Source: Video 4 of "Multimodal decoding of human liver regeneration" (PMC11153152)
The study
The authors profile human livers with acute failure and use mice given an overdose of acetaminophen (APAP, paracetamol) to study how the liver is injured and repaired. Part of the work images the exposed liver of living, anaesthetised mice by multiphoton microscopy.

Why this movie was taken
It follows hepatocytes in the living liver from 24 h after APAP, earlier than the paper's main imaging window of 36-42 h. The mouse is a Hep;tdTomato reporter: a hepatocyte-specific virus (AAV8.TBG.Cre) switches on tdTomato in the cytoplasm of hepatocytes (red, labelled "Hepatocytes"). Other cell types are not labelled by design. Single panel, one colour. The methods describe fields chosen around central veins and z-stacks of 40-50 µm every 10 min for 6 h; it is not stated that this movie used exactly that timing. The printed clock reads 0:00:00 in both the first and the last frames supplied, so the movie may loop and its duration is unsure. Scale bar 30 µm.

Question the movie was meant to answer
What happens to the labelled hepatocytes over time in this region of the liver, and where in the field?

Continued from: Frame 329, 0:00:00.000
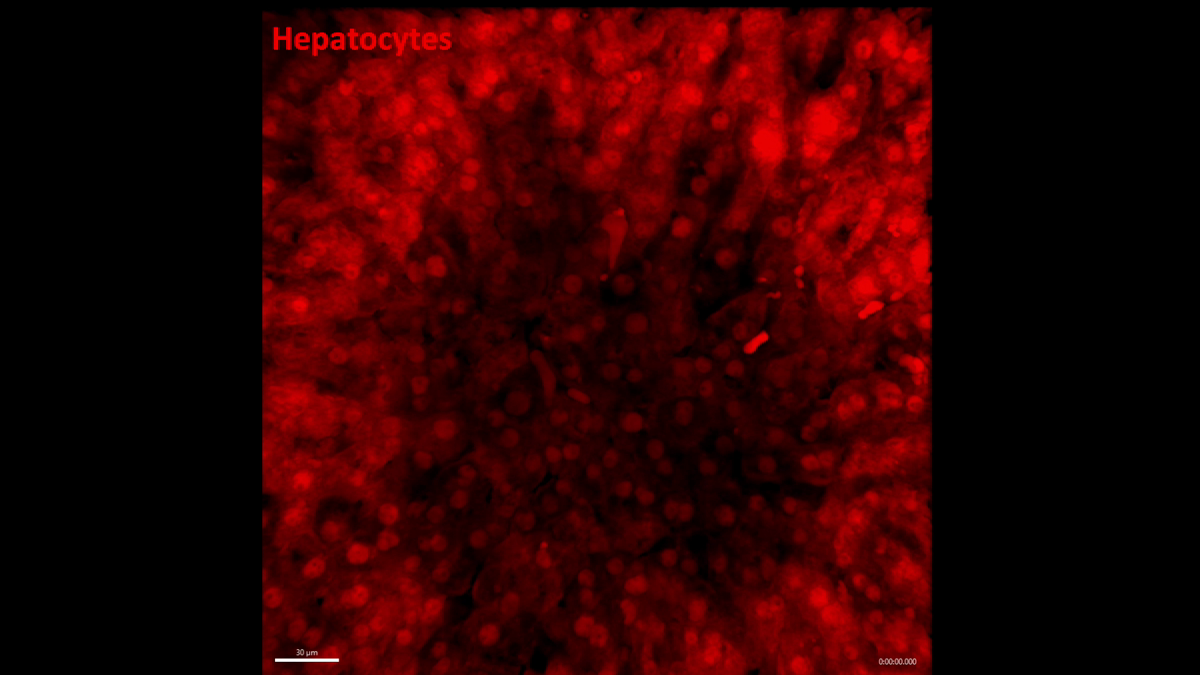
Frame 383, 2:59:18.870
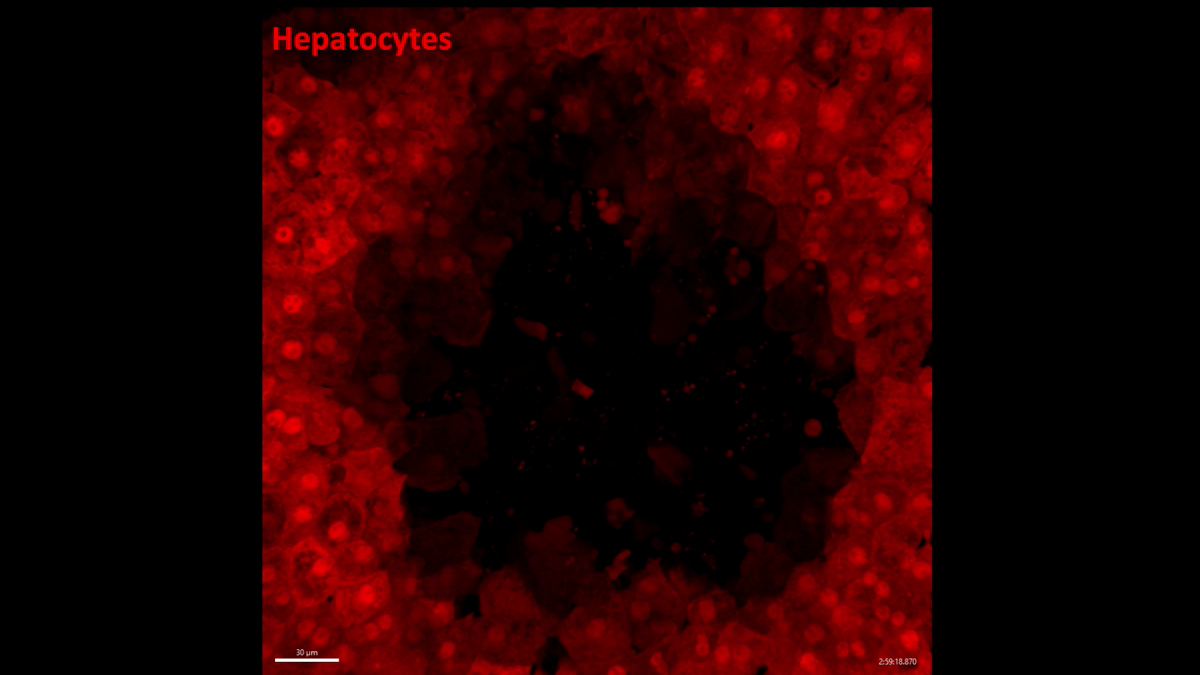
The liver has not been injured a second time: the replayed hepatocytes lose tdTomato in the same order. Most round nuclei in the upper core are still visible at 1:29 but gone by 1:59. Of the neighbouring pair at the core's upper edge, one has faded by 2:19, whereas the other stays bright to 2:29 and is gone at 2:39, when the plane shifts. The first fades while its neighbour stays in focus, so nuclear release is probably staggered between cells.

By 2:59 single dim hepatocytes meet bright ones at sharp shared borders, especially along the left and right rim. tdTomato is too large to pass through gap junctions, so each cell probably keeps or loses its own supply according to its membrane integrity, although unequal reporter expression could also give such steps.

Of the two hepatocyte-sized bodies in the upper core, one is gone by 2:59 and the other is fainter, so they are probably dying cells or focal-plane visitors, not survivors. Rim hepatocytes do not close the gap.

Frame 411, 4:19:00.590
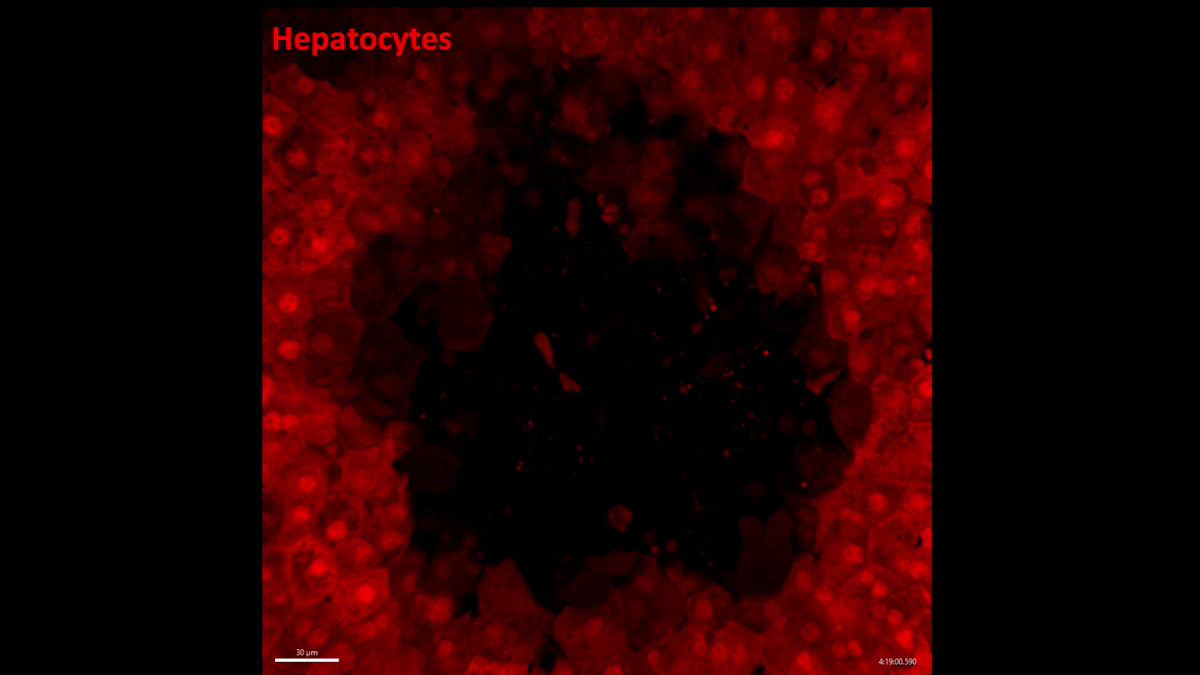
Hepatocytes on the right rim of the necrotic area are failing at different speeds. One polygonal cell, dim but intact since 2:59, keeps its outline through 4:09 and is almost gone at 4:19, with only ragged labelled pieces at its edge. Such an abrupt loss after a long dim phase suggests a final membrane rupture. Three other rim cells empty in the same ten minutes, but the hepatocytes touching this one and the border nuclei look the same, so a focal shift is unlikely to be the main cause. The wedge-shaped neighbour keeps most of its tdTomato and becomes rounder, probably swelling or losing contacts. At the lower right, a dim cell shows one smooth lobe by 3:09 and two from 3:29, probably large blebs, which in other necrotic cells precede rupture (PMC3513597).

An elongated body, absent at 2:59, lies against the rim by 3:19, then widens and stays to 4:19. It may be a phagocyte that has arrived carrying label, or a fragment coming into focus.

The nucleus-like body is still faintly visible at 4:19. No closure is visible.

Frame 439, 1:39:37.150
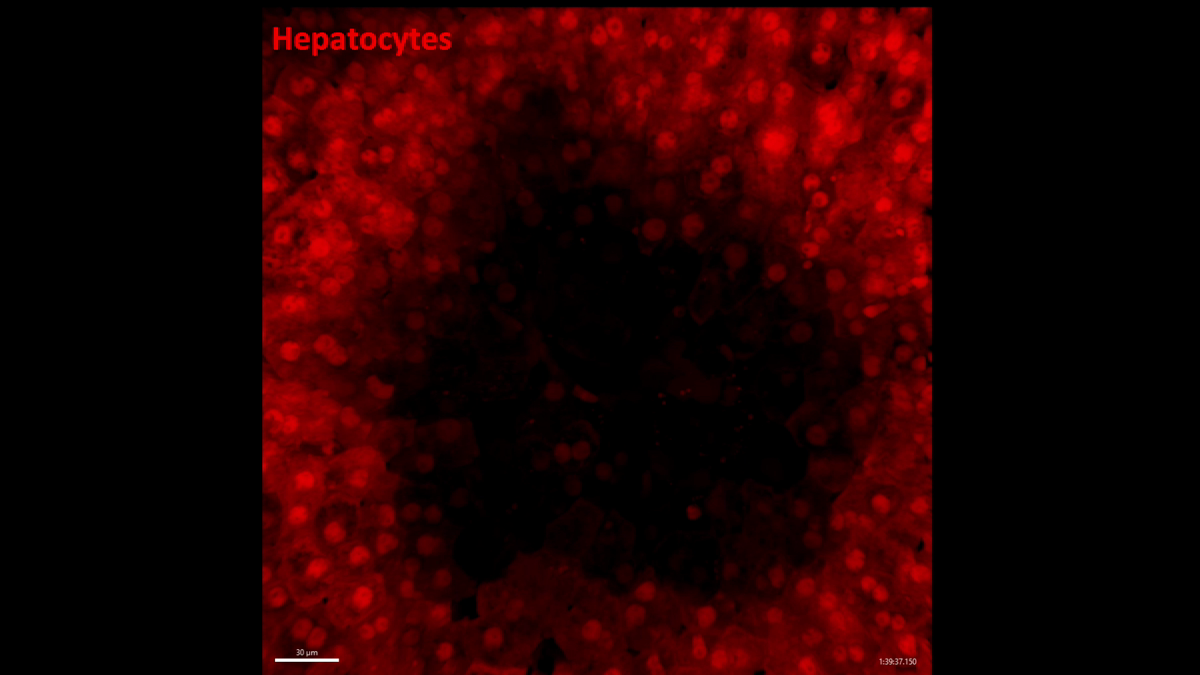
The hepatocytes are in the early loss phase again; the clock has restarted, so the core has not healed. Their nuclei appear to give up tdTomato roughly from the darkest tissue outward. In the upper core, a nucleus inside an already dark patch fades between 0:19 and 0:39. A larger nucleus nearby stays clearly labelled to 1:29 and is nearly gone at 1:39, while other nuclei beside it and the pair at the upper edge of the core remain labelled. That order fits cells in the most injured tissue having ruptured first, probably those with the heaviest NAPQI load, and the abrupt loss beside unchanged nuclei argues against a general focal shift.

A second side-by-side pair, at the left of the core, is visible to 1:09, but by 1:29 only one faint nucleus remains there. The cell around it keeps a faintly labelled body at 1:39, so this looks more like nuclei leaving the focal plane than a cell emptying through a failed membrane. Border hepatocytes do not advance.

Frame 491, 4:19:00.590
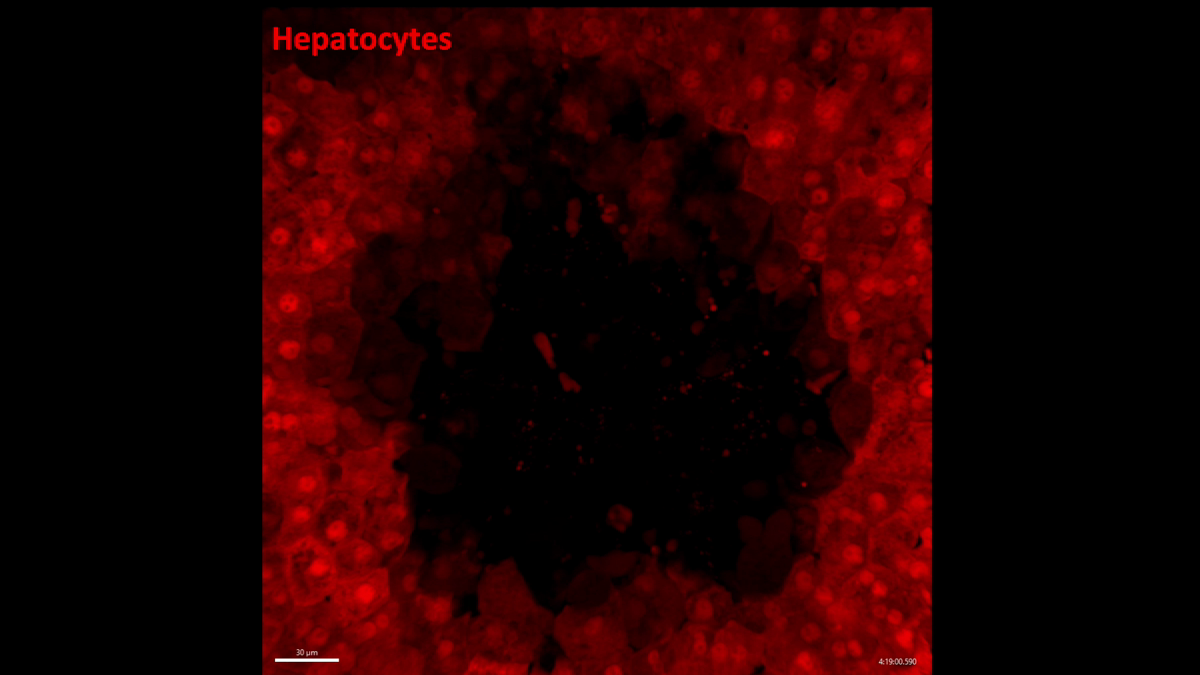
The replay again shows continuing hepatocyte loss, and at the upper-right margin individual cells seem to fail in two stages. Cells there that were still well labelled at 1:59 dim from about 2:09 and are uniformly faint by 2:39. Most then hold that level until about 3:19, and dark gaps open among them by 3:49 and widen by 4:19. Slow leakage through an impaired membrane, then rupture, would produce this. The first fall begins before the focal plane shifts between 2:29 and 2:39, although that shift sharpens it.

From 2:59 the strongly labelled hepatocytes behind them keep a scalloped edge that follows cell borders and barely moves. A side-by-side nuclear pair on the failing side is clear to 2:19, faint at 2:29 and gone at 2:39, whereas two ring-like nuclei in the retained tissue nearby persist to 4:19. Field-wide bleaching or sideways drift would not readily separate such close neighbours.

At the lower margin, a rounded body about 12 µm across persists from 2:59 while a neighbouring hepatocyte empties by 4:19. It shifts about 10 µm at 3:39 and is back by 3:59, so a motile, debris-filled phagocyte is more likely than an inert hepatocyte remnant, though its identity is unmarked. No closure is visible.

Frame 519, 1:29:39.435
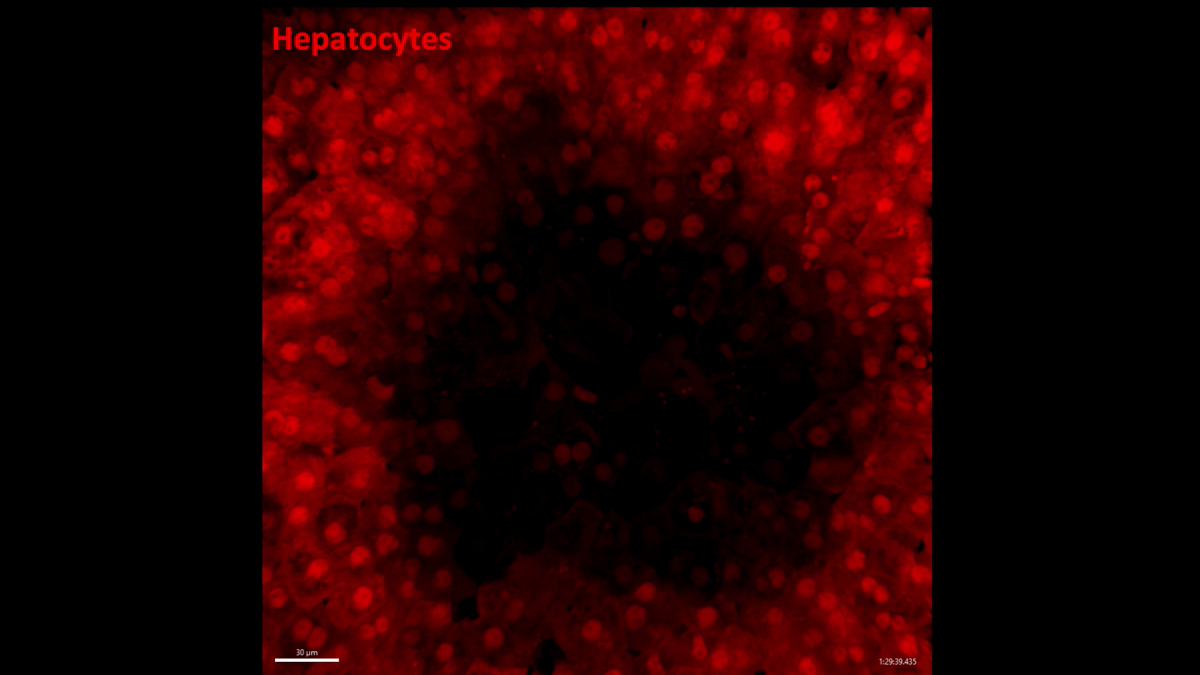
The liver is again in its early loss phase, because the clock has restarted; the core has not recovered. In the upper core, hepatocytes lose most of their remaining cytoplasmic tdTomato between about 0:29 and 1:09, as a dark area spreads upward around several nuclei. Those nuclei stay in place and stand out more clearly through 1:29. They need not have gained protein; the cytoplasm around them has probably leaked.

Along the upper-right border, a chain of small labelled beads lies among hepatocytes that keep their tdTomato. Parts of it are visible from about 0:09, the full chain from 0:19, and most of it holds its position to 1:29. Injured hepatocytes are known to shed membrane blebs, so the chain may be fragments lodged along a sinusoid, although no vessel or bile canaliculus is marked. A short rod at the right margin also persists, whereas the bright core rod seen at 0:09 is gone by 0:19.

A faint elongated trace appears from about 0:59 on the core side of where the tapered body lay, well after that body has faded. It is therefore probably a separate cell or fragment. Border hepatocytes do not advance.

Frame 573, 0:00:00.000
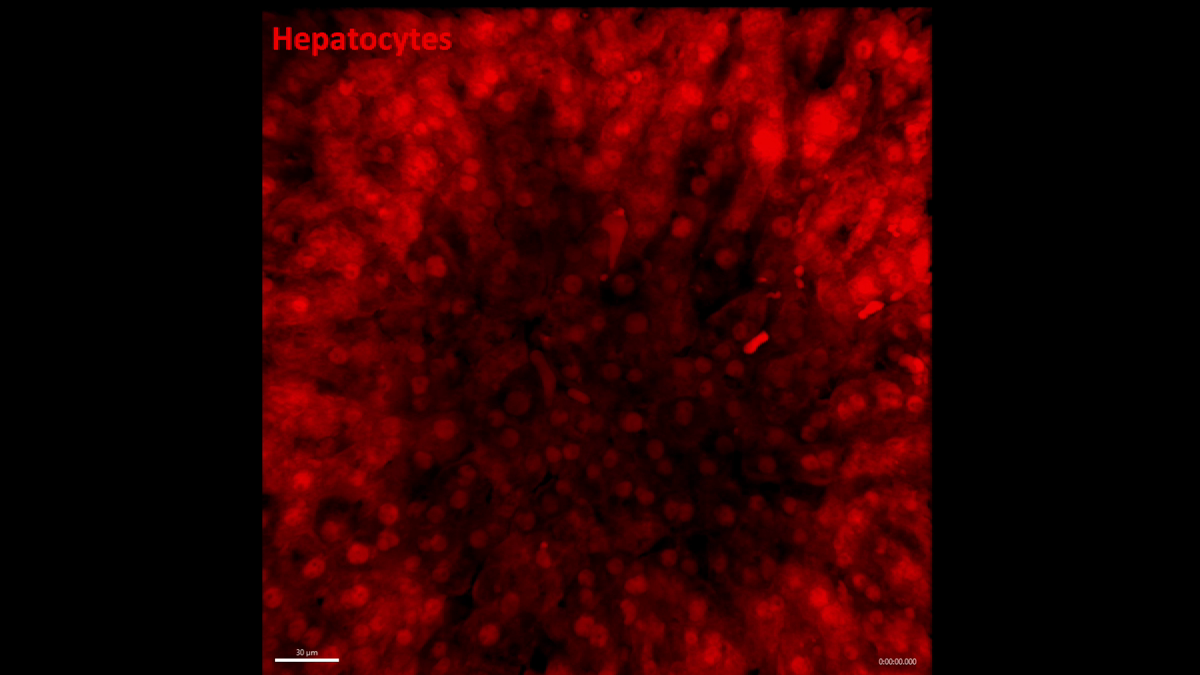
The liver has not healed; the clock has restarted, and the refilled core is the early lesion again. Over the replayed 1:29-3:59, labelled debris in the core is changing after most hepatocyte nuclei have faded. The large rounded body at the upper margin has distinct smaller spheres by 2:49, then looks broken into smaller pieces by 3:59, which fits a dying hepatocyte fragmenting, or its remains being processed by unlabelled phagocytes. The elongated body beside it appears between 2:29 and 2:49, then stays, so it either arrived or came into focus.

The body that later becomes wedge-shaped is only a faint streak at 1:29-1:59, brightens by 2:29 and is much brighter by 3:19, while hepatocytes around it dim. A phagocyte gathering tdTomato-laden debris could do this, but so could a focal shift. At the left rim, a dim polygonal hepatocyte keeps a straight edge against the core from 2:49 to 3:59 without advancing, so it shows persistence but no closure.

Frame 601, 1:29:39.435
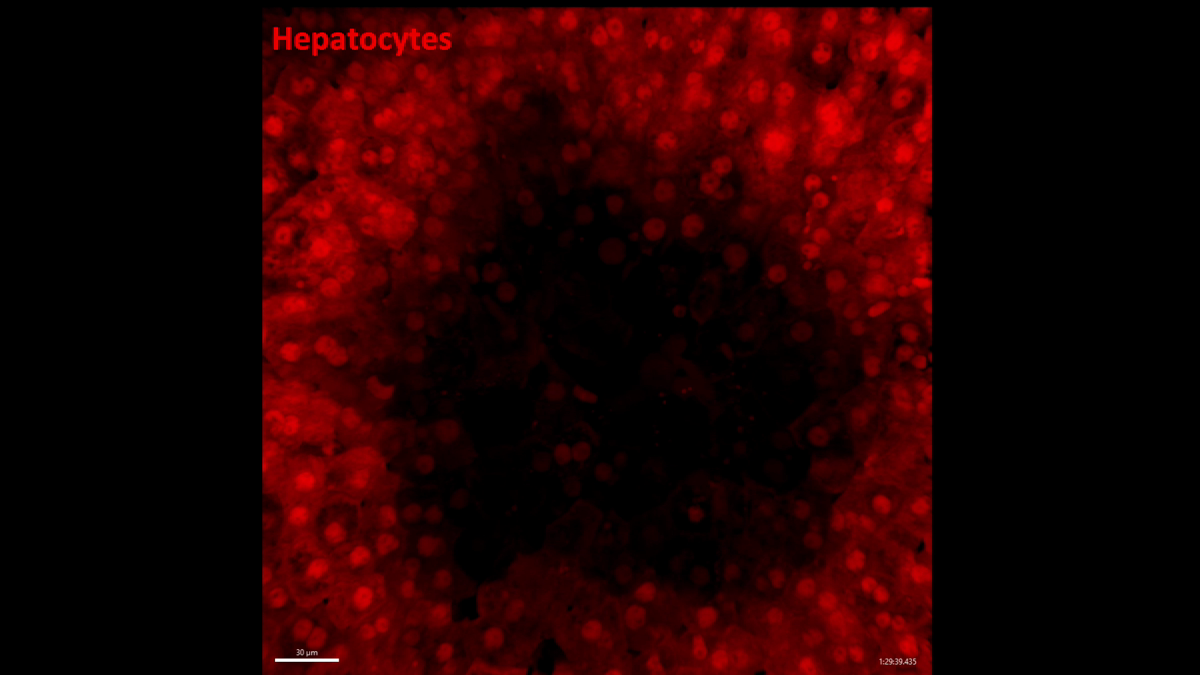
The liver shows early hepatocyte loss again because the clock has restarted. What differs is how firmly each structure holds its label. In the left of the core, a slender curved body about 25 µm long dims by 0:29 and is only a faint streak at 1:09, while the short rod beside it stays labelled in place. The curved body probably held diffusible tdTomato, and the rod trapped or autofluorescent material.

Along the upper-right border, dark channels between hepatocyte plates, probably sinusoids, run toward the core at 0:00 but are indistinct by 0:59. Sinusoids can become congested after acetaminophen, yet different nuclei appear there, so a depth change is likelier.

The beads of the chain nearest the core vanish between 1:09 and 1:29, perhaps through breakdown or focal shift. An oval, empty-looking outline then appears in the core, possibly a hepatocyte ghost. Border hepatocytes do not advance.

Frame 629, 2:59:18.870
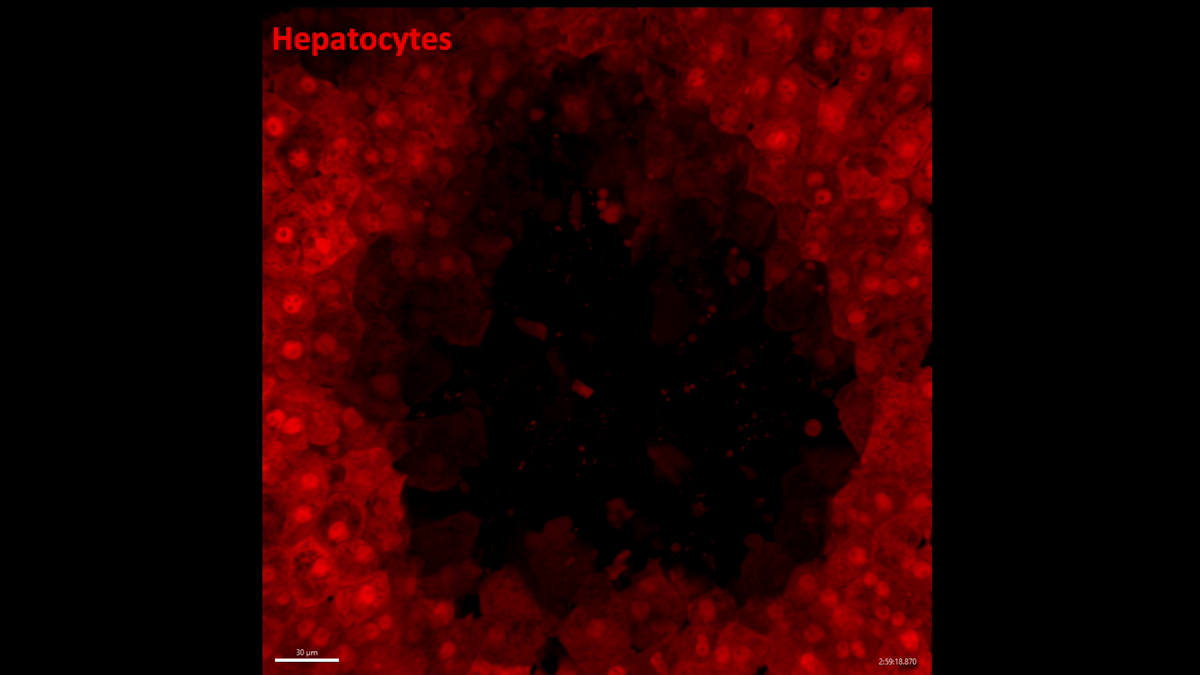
The replay shows the upper-right hepatocytes separating into failing and retained cells, with no new injury. One intensely labelled hepatocyte keeps its place and tdTomato throughout. Its core-facing edge becomes sharp between 2:29 and 2:49 as the cells beside it dim, so this margin forms where neighbours fail, without border cells moving inward. The neighbours were already dimming at 2:09; the focal shift between 2:29 and 2:39 sharpened the step. The nuclear pair on the failing side is still faintly visible at 2:29.

Deeper in, a single round nucleus about 10 µm across fades from 1:29, and a cluster of smaller spheres occupies nearly the same spot by 2:49. It may be a dying hepatocyte breaking into nuclear fragments or blebs, but tdTomato does not mark DNA, and another depth could supply the spheres.

The remaining upper beads along the border last to 2:29 and are mostly gone by 2:49, while two ring-like nuclei beside them persist. Because the plane shifts in between, the beads may simply have left it. In the core, the oval ghost gives way by 2:19 to a broader rounded outline holding bright puncta, which lasts to 2:59 and may be a disintegrating hepatocyte. No closure is visible.

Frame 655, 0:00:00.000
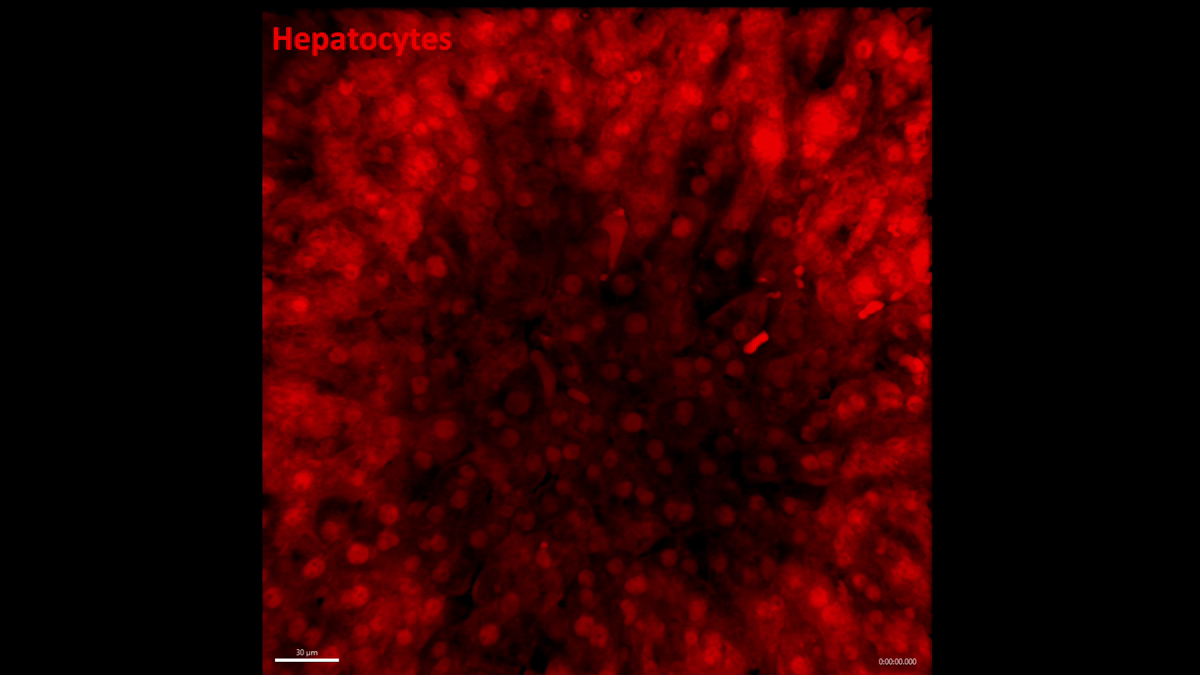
The liver has not recovered: the clock restarted after the replayed late phase, in which dying hepatocytes mostly broke down in short, unsynchronised steps. In the upper core, the remaining dim, hepatocyte-sized body persists to 3:09, is a faint outline at 3:19 and is gone by 3:29, which favours a failing cell over a survivor. At the lower-left rim, one dim cell keeps its area to 3:39, has half faded by 3:49 and is gone by 3:59 apart from ragged fragments. The rounded cell beside it, about 22 by 28 µm and so still hepatocyte-sized, keeps its label. A final membrane rupture confined to one cell would explain such a quick loss; a depth change would have altered both.

The rounded cluster at the upper margin holds together to about 3:39, then separates into smaller pieces by 4:09 while the elongated body beside it stays. This supports fragmentation in place, perhaps with unlabelled phagocytes helping. Another oval body emerges in the dim upper-left tissue by 3:49 and is larger at 4:09; it may be an arriving phagocyte, a shrunken hepatocyte or a focal-plane visitor. Rim hepatocytes still do not advance.

